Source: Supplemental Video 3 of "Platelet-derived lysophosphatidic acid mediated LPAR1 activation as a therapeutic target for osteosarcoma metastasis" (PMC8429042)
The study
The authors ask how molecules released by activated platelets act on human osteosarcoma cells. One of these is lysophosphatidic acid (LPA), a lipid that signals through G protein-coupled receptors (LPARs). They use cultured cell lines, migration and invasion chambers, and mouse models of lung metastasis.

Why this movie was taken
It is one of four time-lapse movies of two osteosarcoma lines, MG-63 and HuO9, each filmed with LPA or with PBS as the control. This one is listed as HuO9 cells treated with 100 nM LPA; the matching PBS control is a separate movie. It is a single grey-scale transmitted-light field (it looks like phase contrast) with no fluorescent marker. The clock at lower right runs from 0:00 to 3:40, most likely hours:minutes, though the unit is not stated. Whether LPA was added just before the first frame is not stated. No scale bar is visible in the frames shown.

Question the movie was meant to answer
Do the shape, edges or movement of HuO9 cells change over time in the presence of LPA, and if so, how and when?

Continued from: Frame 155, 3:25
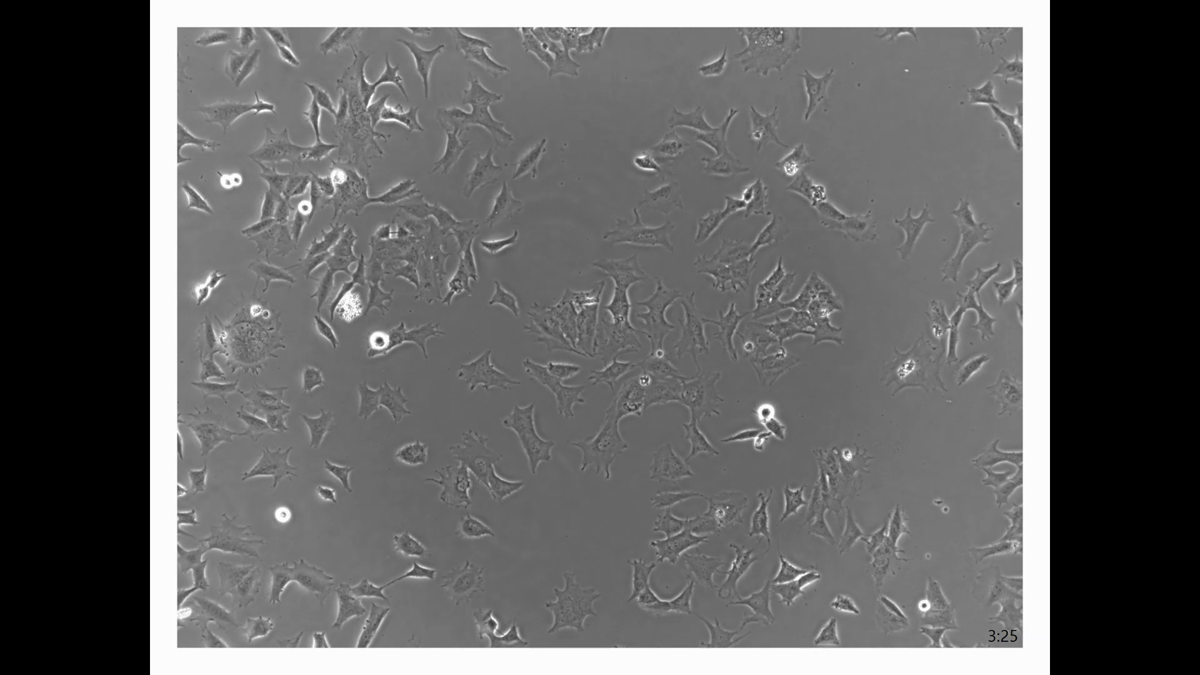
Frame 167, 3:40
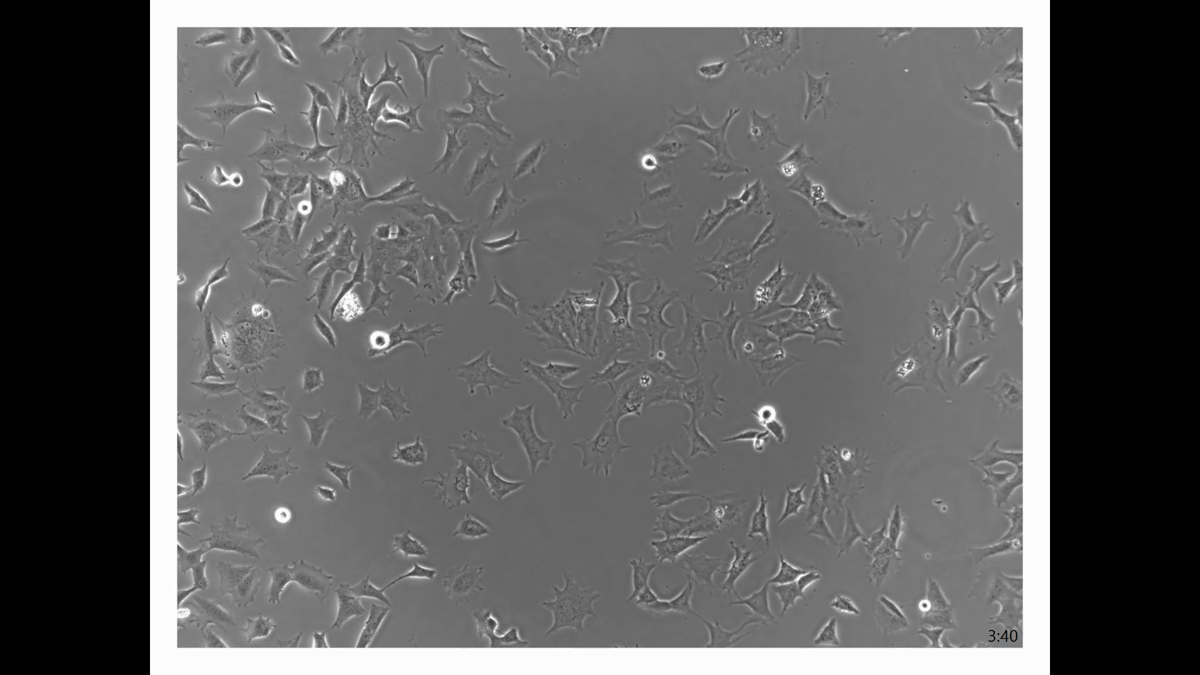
HuO9 daughters are respreading while other cells are still rounding, so the field ends in the same unsynchronised state. The far-left pair stretches into slender, dimmer cells as the small body beside it drifts away. One daughter of the upper-left doublet flattens and draws out a point from about 3:35 while its sister stays round. This fits renewed actin protrusion and integrin grip after cytokinesis, not always in step between sisters. The bright oval above the upper centre-right island becomes a compact sphere by 3:40, probably entering mitosis.

Three spheres round since 2:15–2:20, at lower left, lower right and below the large left-hand island, remain undivided after 80–85 minutes, and the centre-right sphere after 60. The timed dividing cells took 40–50. Slow mitosis, arrest, detachment or death are all possible; in the PBS movie one HuO9 cell stayed round for about 95 minutes and still divided. In the right-central island, one cell turns bright and knobbly from about 3:35, perhaps early blebbing.

Over the whole movie, edges and shapes remodel continually, but no uniform contraction, shared front or strong migration emerges. Most spread cells end within about a fifth of a cell length of where they began.

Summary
HuO9 cells hold their shape through a balance of actin protrusion, integrin grip and myosin tension, and they reset it one cell at a time. At 0:00 they are attached, mostly spindle- or star-shaped, singly or in loose islands. By 1:00 several rounded cells have respread and some spiky margins look smoother. Around 1:30 several cells elongate along their own axes, but from about 1:40 and through 2:20–3:40 many have concave, pointed edges, and large flat cells exchange ruffled rims for radial spikes, probably where membrane retracts between lasting adhesions.

From about 1:45 scattered cells round up, as adhesion release and RhoA/ROCK-driven cortical tension would produce. At least five cells appear to divide: one at the lower edge by about 1:15, after showing a probable metaphase plate, and four between about 2:30 and 3:25. The three best-timed spheres take roughly 40–50 minutes from rounding to splitting, and some daughters flatten and regain processes by 3:40. Other rounded cells stay undivided, and one becomes a knobbly, probably apoptotic mass from about 2:30. Most islands and large flat cells stay nearly in place.

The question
Partly. HuO9 shape and edges do change in the presence of LPA: compare 0:00 with 1:00 for respreading, and 1:00 with 2:20 and 3:40 for concave edges, narrowing and rounding. The changes are staggered and often reversible. Movement changes little: tracked spread cells shift by a median of about a tenth of a cell length in 3 h 40 min, and no shared front or direction forms.

The movie therefore gives no sign of a uniform contraction or strong migration, though a response before 0:00 could be missed. Nor does it show that LPA caused the changes. In the PBS movie, HuO9 cells also narrow, gain pointed edges and round up, with more bright round cells than here, and they travel about as little. One field per condition cannot exclude a modest effect; blinded tracking of speed, area and edge shape in replicate fields would be needed.

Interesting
1. Rounding fits division in some cells, but three spheres round since 2:15–2:20, at lower left, lower right and below the large left-hand island, stay undivided for 80–85 minutes. Slow mitosis, chromosome errors, detachment or death could explain this. A PBS cell divided after about 95 minutes of rounding, so slow mitosis is possible without added LPA. Histone-H2B imaging with a caspase reporter would separate these.

2. New lasting spheres appear only after about 1:45. This could be partial cell-cycle synchrony from handling, or chance, since several bright pairs at 0:00 had probably just divided. In the PBS movie rounding is spread through the whole period and is commoner, so LPA is not needed for it. LPA driving quiescent cells into mitosis this fast is unlikely, but an effect on the timing in G2 cells is possible. Confidence is low; longer filming, event counts in replicate fields and a FUCCI reporter would test it.

3. Some neighbours appear mechanically linked: by 2:15 a thinning link gives way as the partner shortens, while by 2:40 another rounding cell keeps a tail to its partner. Tension across junctions or retraction fibres is moderately likely. Laser cutting, cadherin labelling and ROCK inhibition could test it.

